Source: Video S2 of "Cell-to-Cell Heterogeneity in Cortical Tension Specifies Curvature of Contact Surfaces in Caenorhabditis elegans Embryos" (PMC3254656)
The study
The authors ask what sets the shape of the contact surface between the two cells of the embryo, the larger anterior cell (AB) and the smaller posterior cell (P1). They use DIC microscopy, laser fusion and killing of cells, drugs, mutants and computer simulation.

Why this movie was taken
It is one of a pair of laser-fusion movies, made before (Video S1) or after (this one) the contact surface, flat at first, has become curved. A wild-type embryo on an agar pad is filmed at its center plane with DIC optics; there is no fluorescent marker. A UV laser (337 nm) is fired several times at a peripheral site of the contact surface to fuse the cells, about 8 min after the previous division is completed for this condition. Yolk granules are visible in the cytoplasm. Images were taken every 100 ms; the printed clock runs from 0 to 30 sec. The paper's figures place anterior to the left; this is not stated for the movie, but the larger cell is on the left. No scale bar is shown.

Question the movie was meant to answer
What happens to the contact surface and the contents of the two cells when the boundary between them is irradiated at this stage?

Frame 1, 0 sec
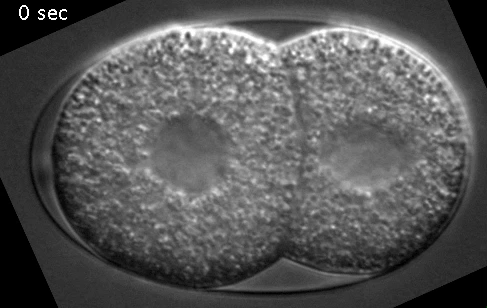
The embryo is two cells confined in an eggshell, the larger anterior AB and the smaller posterior P1, pressed together across two apposed plasma membranes, each backed by an actomyosin cortex. Cortical tension squeezes the cytoplasm and sets each cell's internal pressure, while adhesion and the cortices at the contact help set the tension of the boundary. If the boundary behaves like a fluid film, its curvature reports a pressure difference and it bows toward the lower-pressure cell. With equal cortical tensions the smaller cell should have the higher pressure and bulge into AB.

Here the opposite holds: the contact runs from the two surface clefts and arcs into P1, so AB bulges posteriorly. AB may therefore have higher pressure, perhaps from a stiffer cortex, though local cortical forces could also bend the boundary. Opening it with the laser tests this, because a pressure difference should drive yolk granules through the hole and let the curve relax.

At this moment the cells still look separate. A thin granule-free line marks the boundary, and neither cell is visibly deflating. Each has one large clear nuclear region that excludes yolk, round in AB and more oval in P1, with no sign of cleavage, so both are between divisions or only preparing for the next.

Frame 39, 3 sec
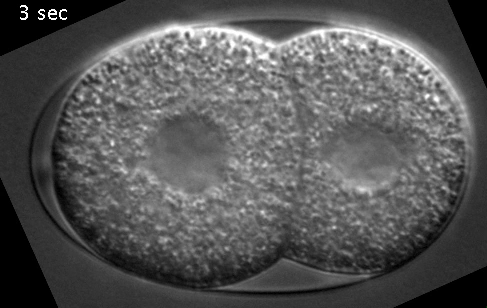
The two cells still hold separate shapes: the contact keeps its arc into P1, neither surface cleft has opened, and AB and P1 keep their outlines. Whatever pushes or pulls the boundary posteriorly has therefore not been visibly released in these three seconds. Yolk granules jostle in both cells, but any net drift beside the contact is below about 0.1 µm/s if the eggshell is about 50 µm long, as is typical. Both nuclei stay in place, so bulk cytoplasm has not begun to flow.

The one local difference lies at the periphery of the contact, just inside one cleft. There a faint row of dark spots on the AB side sharpens into a short dark streak over about two seconds and persists, while the granule-free boundary beside it stays traceable. This may be early laser damage, though aligned granules at the focal plane could look similar. If the laser has already been fired, the two membranes and their cortices have not yet been opened wide enough for the viscous, granule-packed cytoplasm to pass.

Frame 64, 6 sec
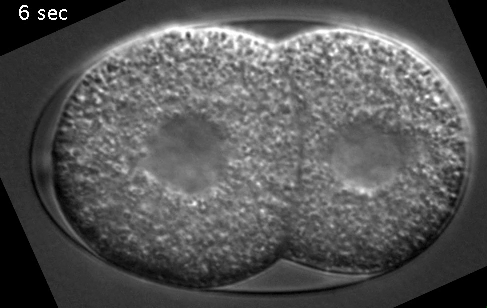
The boundary between AB and P1 opens abruptly just inside one cleft, and AB's cytoplasm pours into P1. Until about 4 sec the granules there are still; then, within about 0.2 s, they start moving posteriorly together and reach about 2 µm/s (assuming a 50 µm eggshell). Yolk on AB's side converges on a spot roughly 3 µm below the cleft, crosses the line of the contact in a stream about 2.5 µm wide, and fans out and slows in P1. The dark streak beside the boundary is swept through with it.

Such a sudden, converging and diverging flow fits a laser-made hole relieving higher pressure in AB. It is about twenty times faster than cortical flow in the one-cell embryo, about 0.1 µm/s (PMC10238861), so ordinary cortical transport is unlikely. A stiffer AB cortex could supply the pressure: in eggshell-free embryos AB's surface tension is higher than P1's (PMC12236823).

Deeper in, the boundary still separates the cells and bows into P1, but its middle has begun to retreat toward AB by about 0.2 µm. Both nuclei are still nearly in place.

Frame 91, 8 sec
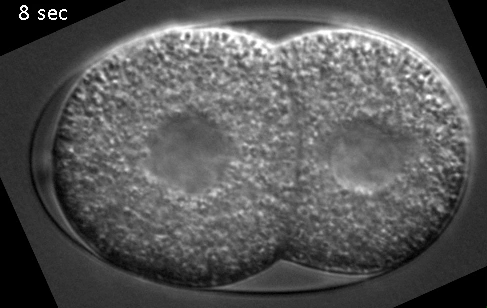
AB's cytoplasm keeps streaming into P1 through the opening beneath the cleft, already more slowly than at first. Granules in the core of the stream now cross the contact line at about 1.5 µm/s (assumed eggshell length), and the stream is about 2 µm wide. On P1's side they fan out and slow to about 0.7 µm/s within two micrometres of the opening, as expected when a jet enters viscous cytoplasm. The slowing of the core could mean that part of the pressure difference has been spent or that the opening has narrowed.

The granule-free boundary ends freely beside the stream and remains continuous deeper in, so the cells are joined only at the periphery. Its middle moves another 0.2 µm or so toward AB, and the bow into P1 begins to shallow. AB losing volume while P1 gains it would do this, so the retreat supports transfer rather than granules merely circulating near the cleft. P1's clear nuclear region looks oval again without clearly shifting, so its brief rounding was more likely a focal change than a push from flow.

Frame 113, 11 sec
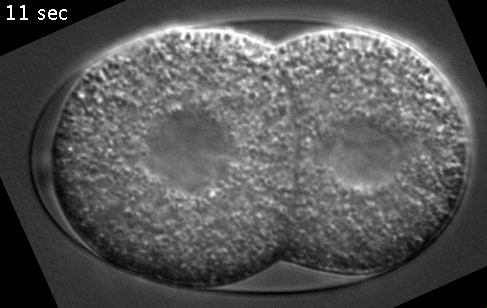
AB's cytoplasm continues to flow into P1 through the gap near the cleft, and its core slows further to about 1.2 µm/s (assumed eggshell length). The band of bright yolk granules just inside P1 slows as it moves away from the opening and spreads, while fresh granules keep arriving behind it from AB. Granules stalling inside P1 therefore show the jet dissipating in viscous cytoplasm, not the transfer stopping.

The surviving boundary is clear near the gap, where its free end curves anteriorly toward the cleft. Deeper in it still bows into P1, but since the opening formed its middle has retreated by about 0.5 µm. The steady retreat beside a slowing stream suggests that AB is draining under a pressure difference that has fallen but not vanished.

AB's nucleus starts to shift by a few tenths of a micrometre toward the irradiated side, probably drawn by cytoplasm converging on the opening. P1's nucleus begins a similarly small anterior shift.

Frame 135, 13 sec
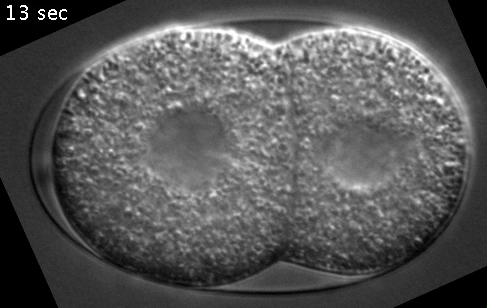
The opening between AB and P1 stays open, and cytoplasm still crosses it at about 1 µm/s (assumed eggshell length). From about 12 sec a dark line seems to hang from the cleft across much of the gap, but granules at the level of the stream keep passing posteriorly through it. The line is therefore not an intact boundary; it could be a torn edge of membrane and cortex beside the plane, or granules lined up by the flow. The dark cluster on AB's side is part of the incoming material.

The fall from the initial burst to this slower flow fits a pressure difference that dropped early and is now sustained, as would happen if the cortices go on squeezing AB harder than P1 while the cytoplasm's viscosity limits the rate.

The contact still bows into P1, but less: its middle creeps toward AB by another 0.1 µm or so. Both nuclei go on shifting slightly, AB's toward the irradiated side and P1's anteriorly, so the motion is no longer confined to the periphery.

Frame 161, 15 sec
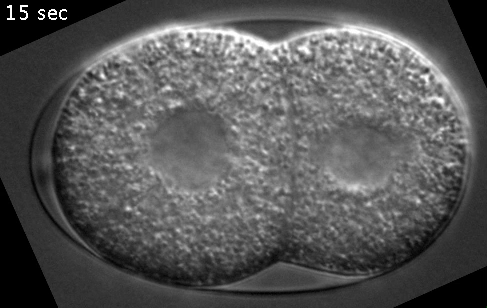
AB and P1 remain joined through the gap, and AB's cytoplasm crosses it steadily at about 1 µm/s (assumed eggshell length). The rate has stopped falling, so the first burst has given way to a sustained flow. The stream is nearly 3 µm wide and reaches slightly deeper along the contact than before, perhaps because the free end of the boundary is giving way. Granules on AB's side, including the dark cluster, move posteriorly and break up as they pass. A bright granule between the contact and P1's nucleus barely moves because it lies outside the jet, not because inflow has stopped.

The boundary can be followed from deep in the embryo to the edge of the stream. It still bows into P1, but its middle retreats by another 0.2 µm, and the cleft above the gap has also moved anteriorly by about half a micrometre since the start. P1 is thus gaining space as AB loses it. A boundary held in shape only by its own cortex would not need to yield this way, so the movement favours a pressure difference that is still being released.

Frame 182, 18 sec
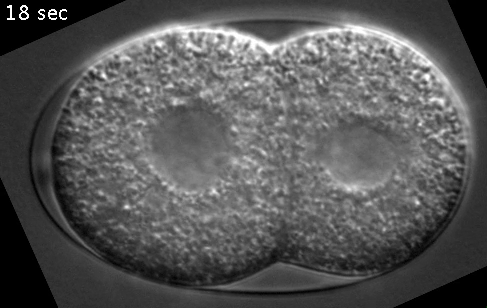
AB keeps emptying into P1 through the opening, and the flow holds at about 1.2 µm/s (assumed eggshell length). Dark yolk granules and short streaks beneath the cleft are material crossing in the stream, which is why no boundary can be followed to the surface there. Granules close beneath the cleft now also move on P1's side, so the flow spreads over more of the outer contact. The cleft keeps its depth, so I see no sign that the surface cortex contracts inward.

Deeper in, the boundary persists, but the contact has visibly flattened. Its middle now lies about 1 µm closer to AB than at the start, so the bow into P1 is down by roughly a quarter once the clefts' own anterior movement is allowed for. P1's nucleus has followed anteriorly by nearly a micrometre and AB's has moved toward the irradiated side, so pressure release is shifting cytoplasm well away from the hole. A small rounded body at the posterior edge of AB's nuclear region may be a nuclear or centrosomal structure entering focus.

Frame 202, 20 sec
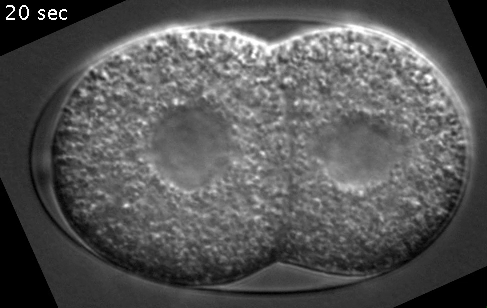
Cytoplasm streams on from AB into P1 beneath the irradiated cleft at about 1.2 µm/s (assumed eggshell length), much as in the previous interval. A short bright streak of yolk appears on AB's side from about 18.5 sec and drifts posteriorly, and dark granules beneath the cleft shift into P1 in the same direction. The stream is about 3 µm wide, so the opening is at least as large as when it formed; it shows no sign of healing. In P1 the material slows as it spreads beneath the surface.

An unchanged rate while the contact flattens suggests that pressure is not falling quickly. AB's cortex may keep contracting as the cell shrinks, or a widening opening may offset a weaker push.

Deeper in, the granule-free boundary sharpens and stays intact, and its middle moves another 0.2 µm toward AB. Its bow into P1 persists but continues to shallow. P1's nucleus moves slightly further anteriorly, in step with the contact.

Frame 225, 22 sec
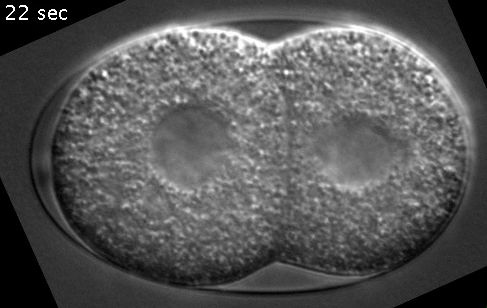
AB's cytoplasm passes into P1 through the breach just inside the cleft, and one granule now traces it individually. A bright yolk granule, paired with a fainter one at first, comes into view beneath the cleft on AB's side soon after 20 sec. It moves steadily posteriorly and by 22 sec lies on P1's side of the line joining the cleft to the free end of the boundary, covering about 2 µm in 2 s (assumed eggshell length). The core of the stream reaches about 1.4 µm/s. This is about tenfold faster than cortical flow in the one-cell embryo, about 0.1 µm/s (PMC10238861), so pressure-driven flow remains likelier than cortical transport.

The jet is local, but its consequences are not. The middle of the contact moves another 0.2 µm toward AB, and P1's nucleus shifts anteriorly by about 0.4 µm, its largest step so far. The bow into P1 is reduced but still present, so most of the contact resists and the pressures have not fully equalized.

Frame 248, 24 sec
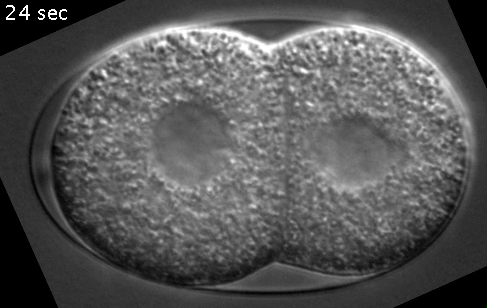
AB's cytoplasm is still moving into P1 through the opening near the irradiated cleft. The bright yolk granule continues posteriorly and ends clearly inside P1, past the line of the surviving boundary. Using the same assumed eggshell length, it covers roughly 2 µm in about 2 s, faster in the first half. Neighbouring granules form oblique streaks behind and around it, as expected if material fans out from a narrow entry. Behind it the core of the stream still runs at about 1.2 µm/s, so the granule slows because it is leaving the jet, not because the drive is failing.

The stream has broadened to about 3.5 µm, with granules now crossing deeper along the contact, so the free end of the boundary may be retreating and the hole growing. P1 granules a few micrometres deeper barely move, which argues against a shift of the whole embryo or focal plane. The deeper boundary is straighter than at the start and again moves about 0.2 µm toward AB. P1's nucleus drifts slightly further anteriorly, and AB's toward the irradiated side.

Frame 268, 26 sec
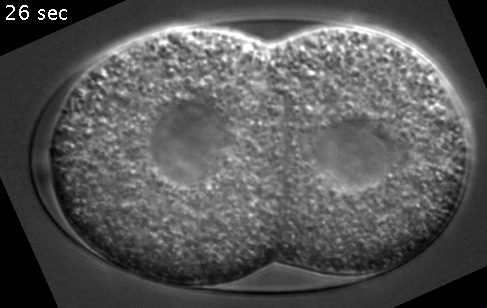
AB's cytoplasm keeps crossing the opening at about 1.1 µm/s, while the material already in P1 slows. The bright tracer granule continues posteriorly and slightly inward without reversing. On the same assumed eggshell length it covers only about 1 µm in 2 s, roughly half its earlier speed. The stream behind it has slowed little, so this loss of speed mainly reflects spreading into P1 rather than a collapsing pressure difference. A P1 granule deeper in shifts only by a fraction of a micrometre.

Bright granules on AB's side bunch just beneath the cleft, at the slower edge of the stream, while those lower down are carried across. The cleft keeps its depth, so the surface cortex shows no clear relaxation over the breach.

The deeper boundary still separates the cells and moves another 0.15 µm or so toward AB, keeping a shallower bow into P1. AB's nucleus continues toward the irradiated side, whereas P1's has nearly stopped moving, so relaxation goes on but is uneven.

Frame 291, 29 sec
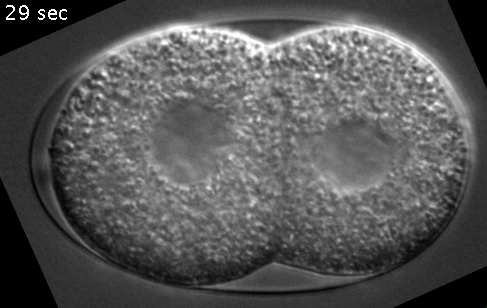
AB's cytoplasm continues to enter P1 beneath the irradiated cleft, now at about 0.9 µm/s, the slowest core speed so far (assumed eggshell length). Granules bunched on AB's side separate: the brightest hangs back at the edge of the stream, while a leading pair moves posteriorly and passes to P1's side before fading. The earlier tracer in P1 still creeps posteriorly and inward, about 0.7 µm in just over 2 s, without returning. Slow material ahead and faster material behind fit a jet that spends itself as it spreads.

The stream is now close to 4 µm wide, so the lower peak speed need not mean much less transfer; the opening may have widened as the contact's free end gave way. A falling pressure difference would also slow it.

The deeper boundary is fuzzier but intact, and its middle again moves toward AB by nearly 0.2 µm. Its bow into P1 is about half what it was at the start, so the contact has relaxed substantially without becoming flat. The consistent AB-to-P1 direction supports higher pressure in AB.

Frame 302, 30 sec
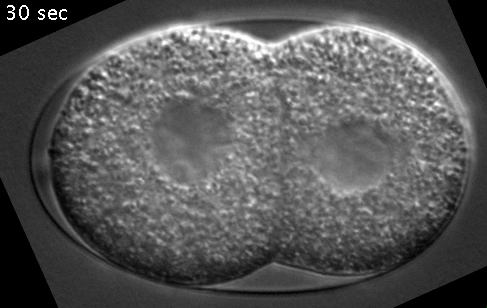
AB's cytoplasm is still flowing into P1 as the movie ends, with no sign of equalization. Granules in the core of the stream cross at about 1.2 µm/s (assumed eggshell length), while a small bright granule closer to the cleft, at the stream's edge, moves less than half as fast. The older tracer in P1 keeps its slow posterior creep of about 0.3 µm/s, without recoil.

The granule-free boundary sharpens, partly through focus. Its outer end hooks anteriorly toward the cleft and stops at the stream, leaving the opening between. Deeper in, it is intact and still bows slightly into P1.

Taken together, the flow has run from AB to P1 without reversal or clear pause since the opening formed at about 4 sec, and the middle of the contact has retreated about 2 µm toward AB, halving its bow. Both cells have responded as expected if AB was the higher-pressure cell at this curved stage. The remaining bow and flow show that release is incomplete, limited by the opening and the viscous cytoplasm. Lasting cortical forces at the contact may hold part of the curve.

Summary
AB and P1 each have a tensile cortex that pressurises the cytoplasm, and the contact should bow toward the lower-pressure cell. At 0 sec it bows about 2.5 µm into P1 (assuming a 50 µm eggshell). For about 4 s nothing moves. Then, within about 0.2 s, the contact opens just inside one cleft and AB's cytoplasm streams into P1. The core of the stream runs at about 2 µm/s at first, falls to about 1 µm/s by 11–13 sec, and continues at about 0.9–1.4 µm/s to the end without clear pause or reversal. Granules converge on the opening in AB, then fan out and slow in P1.

From the moment of opening, the middle of the contact retreats toward AB at a steady 0.08 µm/s, about 2 µm in all, while both clefts move anteriorly by up to 1 µm. The bow is therefore roughly halved, and P1 gains area at AB's expense in this plane. AB's nucleus moves about 1.5 µm toward the irradiated side and P1's about 1.5 µm anteriorly. The contact relaxes steadily but incompletely as AB loses cytoplasm to P1.

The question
When the boundary is irradiated at this curved stage, AB's contents flow into P1 and the contact flattens and retreats toward AB without disappearing. Frames at 3 and 5 sec bracket the onset, granules cross throughout 4–30 sec, and 0, 18 and 30 sec show the flattening. Together these support higher pressure in AB when the contact is curved. Measurements in eggshell-free embryos agree: AB has the higher surface tension and about twice P1's cortical myosin (PMC12236823).

Video S1, irradiated before the curve forms, is the useful comparison. There granules near the irradiated cleft also drift from AB to P1, but at most at about 0.5 µm/s for a few seconds and then at 0.3 µm/s or less, and the middle of the contact shows no comparable retreat. The strong flow thus belongs to the curved stage in this pair.

The movie answers well for direction and relaxation. It does not give the pressure, because the hole is not resolved and may differ in size between the two embryos. One embryo per stage, with no unirradiated control, leaves laser-induced contraction and normal contact movement not fully excluded.

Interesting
1. Both nuclei move, in different directions: AB's toward the opening's side and P1's anteriorly with the retreating contact. Cytoplasmic flow may carry them, or microtubules may pull P1's nucleus toward the contact. The shifts are fairly certain, their causes are not. Test with labelled centrosomes, mock irradiation and brief microtubule depolymerisation.

2. The flow has two phases, a burst that halves within about 8 s and then a plateau of some 20 s, while the stream widens from about 2–2.7 to 3–4 µm. A fast part of the pressure difference may be spent first, with AB's contracting cortex or a growing hole sustaining the rest. The time course is clear, the explanation is a guess. Test with a membrane marker to measure the hole, logged laser pulses, and myosin inhibition.

3. AB's nuclear region becomes irregular, with a small rounded body at its posterior edge at 18 sec and another rounded feature within it at 30 sec. These could be nucleoli, centrosomes or an indented envelope, perhaps reflecting approaching mitosis or deformation by flow. Confidence is low, since focus changes too. Test with nuclear-envelope, histone and centrosome markers in irradiated and control embryos.

